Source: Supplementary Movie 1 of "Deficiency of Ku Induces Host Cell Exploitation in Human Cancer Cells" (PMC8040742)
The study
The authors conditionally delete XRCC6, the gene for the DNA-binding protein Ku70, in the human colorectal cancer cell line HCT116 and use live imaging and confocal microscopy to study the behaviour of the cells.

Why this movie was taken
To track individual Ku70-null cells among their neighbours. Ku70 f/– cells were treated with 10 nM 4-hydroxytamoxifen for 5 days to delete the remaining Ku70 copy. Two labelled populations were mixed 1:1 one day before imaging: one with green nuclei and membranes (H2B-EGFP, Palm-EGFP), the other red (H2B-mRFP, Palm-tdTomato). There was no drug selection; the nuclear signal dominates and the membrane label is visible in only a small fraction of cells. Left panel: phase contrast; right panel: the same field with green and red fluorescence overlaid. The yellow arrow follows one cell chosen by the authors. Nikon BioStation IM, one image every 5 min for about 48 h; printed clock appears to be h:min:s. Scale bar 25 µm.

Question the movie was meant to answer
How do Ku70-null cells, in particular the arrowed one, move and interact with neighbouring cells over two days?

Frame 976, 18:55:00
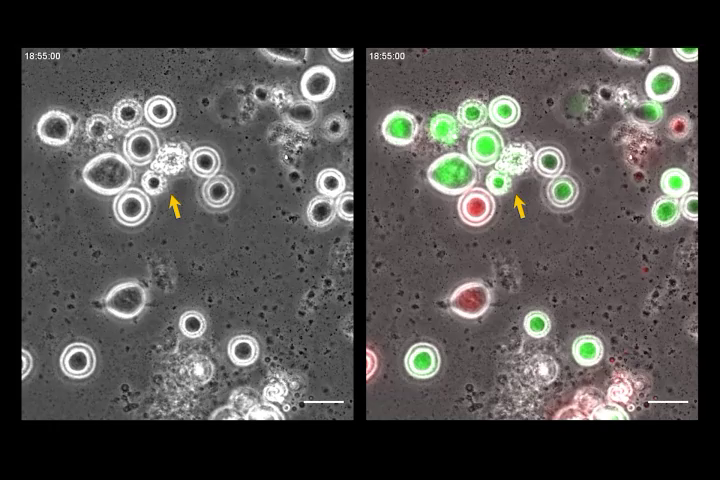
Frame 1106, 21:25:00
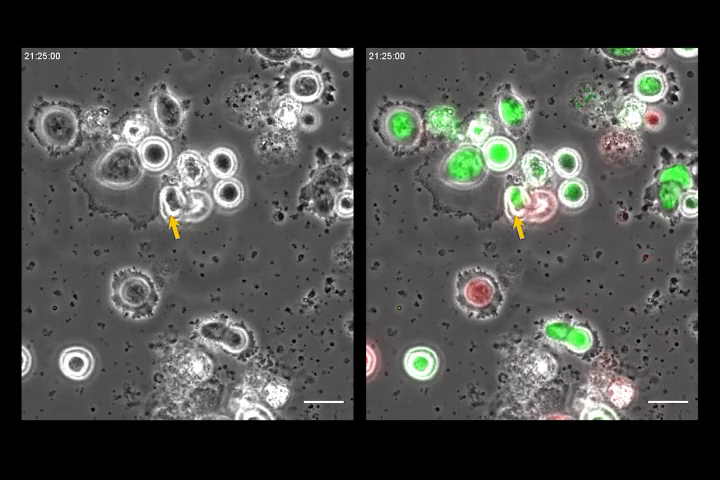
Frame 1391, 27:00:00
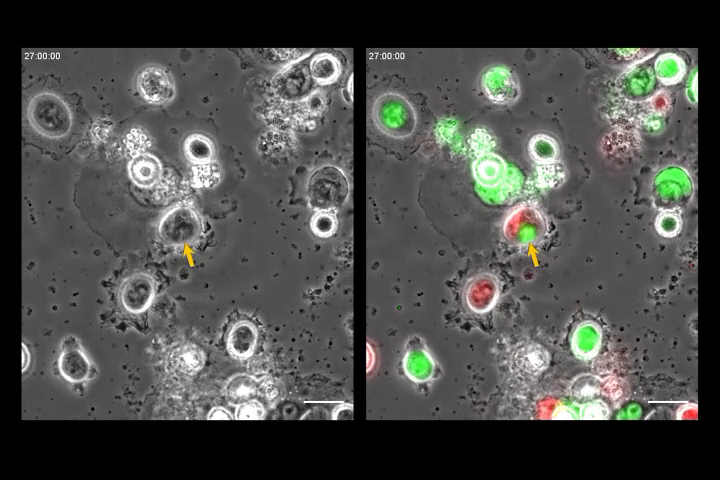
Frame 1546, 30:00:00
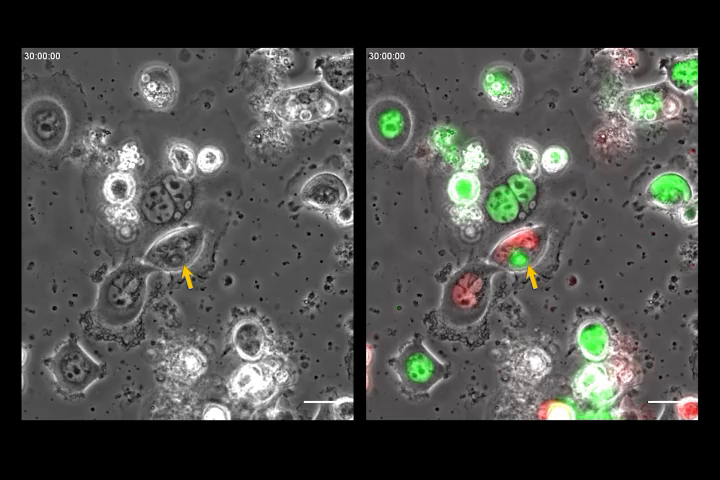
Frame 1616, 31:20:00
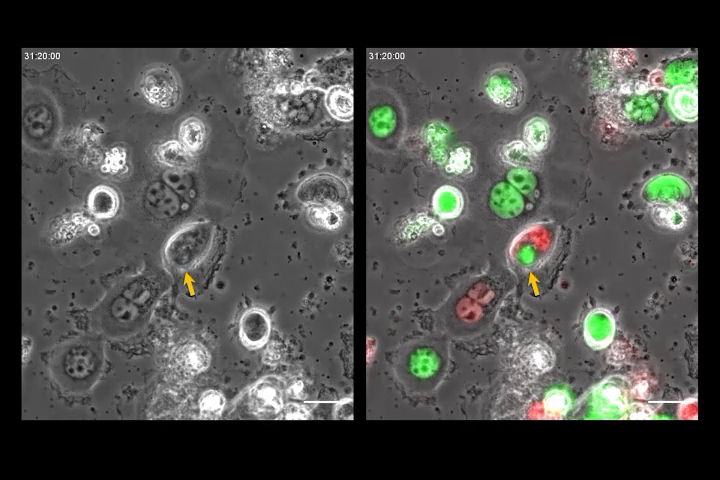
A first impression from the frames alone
One cell apparently enters and leaves successive hosts and survives. Frames: the arrowed cell shares one outline with an EGFP neighbour (about 16:05 to 18:10) and is outside by 18:15. It then lies within one outline with an H2B-mRFP cell from about 22:40, stays closely associated for nearly a day, and is a separate spread cell by 47:55. Known: in entosis the inner cell often dies, but release alive is documented. Inference: a small cell may repeatedly use larger cells as temporary hosts and outlast widespread death. That would make invasiveness a lasting state of this cell rather than one accident. Full internalisation is not shown, and the first host carries the same label.

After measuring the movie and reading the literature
Small cell shelters in two neighbours and survives
One small cancer cell treated to delete Ku70 shares an outline with a neighbour until that neighbour bursts, then with a second for about 14 hours or more, and ends up alive on its own, as the authors themselves report for this movie; whether it was truly inside either neighbour was not tested.

What cannot be shown comes first: no z-stack or outside-only label tests whether this cell was inside its partners, and my size test had no power. One cell was tracked, so nothing is claimed for Ku70-null cells in general.

The sequence itself is there. A small bright EGFP cell comes to share an outline with a dimmer EGFP neighbour, and the pair forms one round body at frames 901-936. Five minutes later debris and a small bright cell lie side by side. From about 1156 it shares one outline with an H2B-mRFP cell for about 14 hours. The nuclei separate, approach again and separate, and two cells are plain by 46 h. It was alive after 2 of 2 associations; 1 of 2 partners burst.

After frame 1551 the two nuclei do not exchange H2B colour, which argues against fusion with the red partner; earlier frames and the same-colour partner are untestable. At the first exit the survivor resembles the original small cell in brightness and the debris is dim. This favours lysis over the host division stated in legend S1B. Against it, the green looked like one even disc at 921-936, so division is not excluded.

Other results count against a strong reading. The red partner goes out of focus during entry. Its outline does not measurably grow. By eye, 4 cells with no visible host also end up spread. One other green pair merges and later shows a small round body beside it, so the behaviour may not be peculiar to the arrowed cell. A lasting invasive state is not demonstrated.

Many cells are round before 19 h. At 19:10-19:40 the red background drops from 96-97 to 88, focus shifts, and the clock skips a frame. A medium change or chamber disturbance is an inference. The arrowed cell spreads many hours later, so this step is context, not a shown cause; part of the halo change is focus.

Of 4 other movies opened, 0 clearly repeat two entries, 1 shows live release and 3 looser association. No undeleted movie is listed.

The finding is the stated content of the Movie 1 caption and Fig. S1B, with the same survival interpretation. S1D, the phase version, was not opened. Nearest independent work, PMC9489212, already shows inner tumour cells outliving outer cells and leaving; entotic escape is reviewed in PMC7563411. Low score.

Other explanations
1. Stacking, docking or tight adhesion without enclosure (0.3). For: focus shift, no size increase, the authors' admission that docking and immersion are not always distinguishable. Against: about 14 h within one smooth outline.
2. Fusion and later fission (0.05). Against, for the second partner only: no H2B mixing from 1551. Untestable for the same-colour first partner and before 1551.
3. First host divided at 18:15, one daughter died and one invaded the red cell (legend S1B) (0.2 for that event). For: joint body rounded, green becomes one even disc by 921-936. Against: no plate or separating chromosome sets in kept frames 896-941 (every 5 min); survivor matches the original small cell in brightness, and debris is dim. Saturated pixels and focus weaken this.
4. Tracking swap (0.05): heavy overlap at 601-661 precedes both associations; the swap risk at 936-941 is rival 3.
5. Lasting trait versus chance contact in crowded rounded cells: one tracked cell cannot separate them.

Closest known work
PMC8040742 (source, text opened): same cell, same movie, same claim; nothing in the first reader's finding is new beyond it. Nearest independent paper opened: PMC9489212 (passages): transient tumour cell-in-cell structures, outer cells killed, inner cells survive and leave, colours do not mix, colorectal cells constantly form and leave; its trigger is T cells, not Ku70 loss. PMC7563411 (review, passages): entotic inner cells can stay viable and escape. PMC4091095 (passages): entosis triggered by matrix detachment. PMC5505699 (abstract only): mitotic entosis. The passages I read do not follow one named cell through two hosts; the source does.

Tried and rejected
Radius test of engulfment (unstable halos, no expected power). Phase line profile to time separation (values fluctuate, no clear step). Colour mixing before 1551 (overlap). Green sums as exact evidence (saturation, focus; used only for rough ranking). Treating the fall in bright halo at 19:20 as pure cell spreading: rejected, since sharpness falls at the same time and halo partly rebounds (0.0504 at 1001, 0.0588 at 1051). Treating the step as the direct cause of the arrowed cell's recovery: rejected, since it spreads many hours later. Re-entry literature search returned unrelated work.

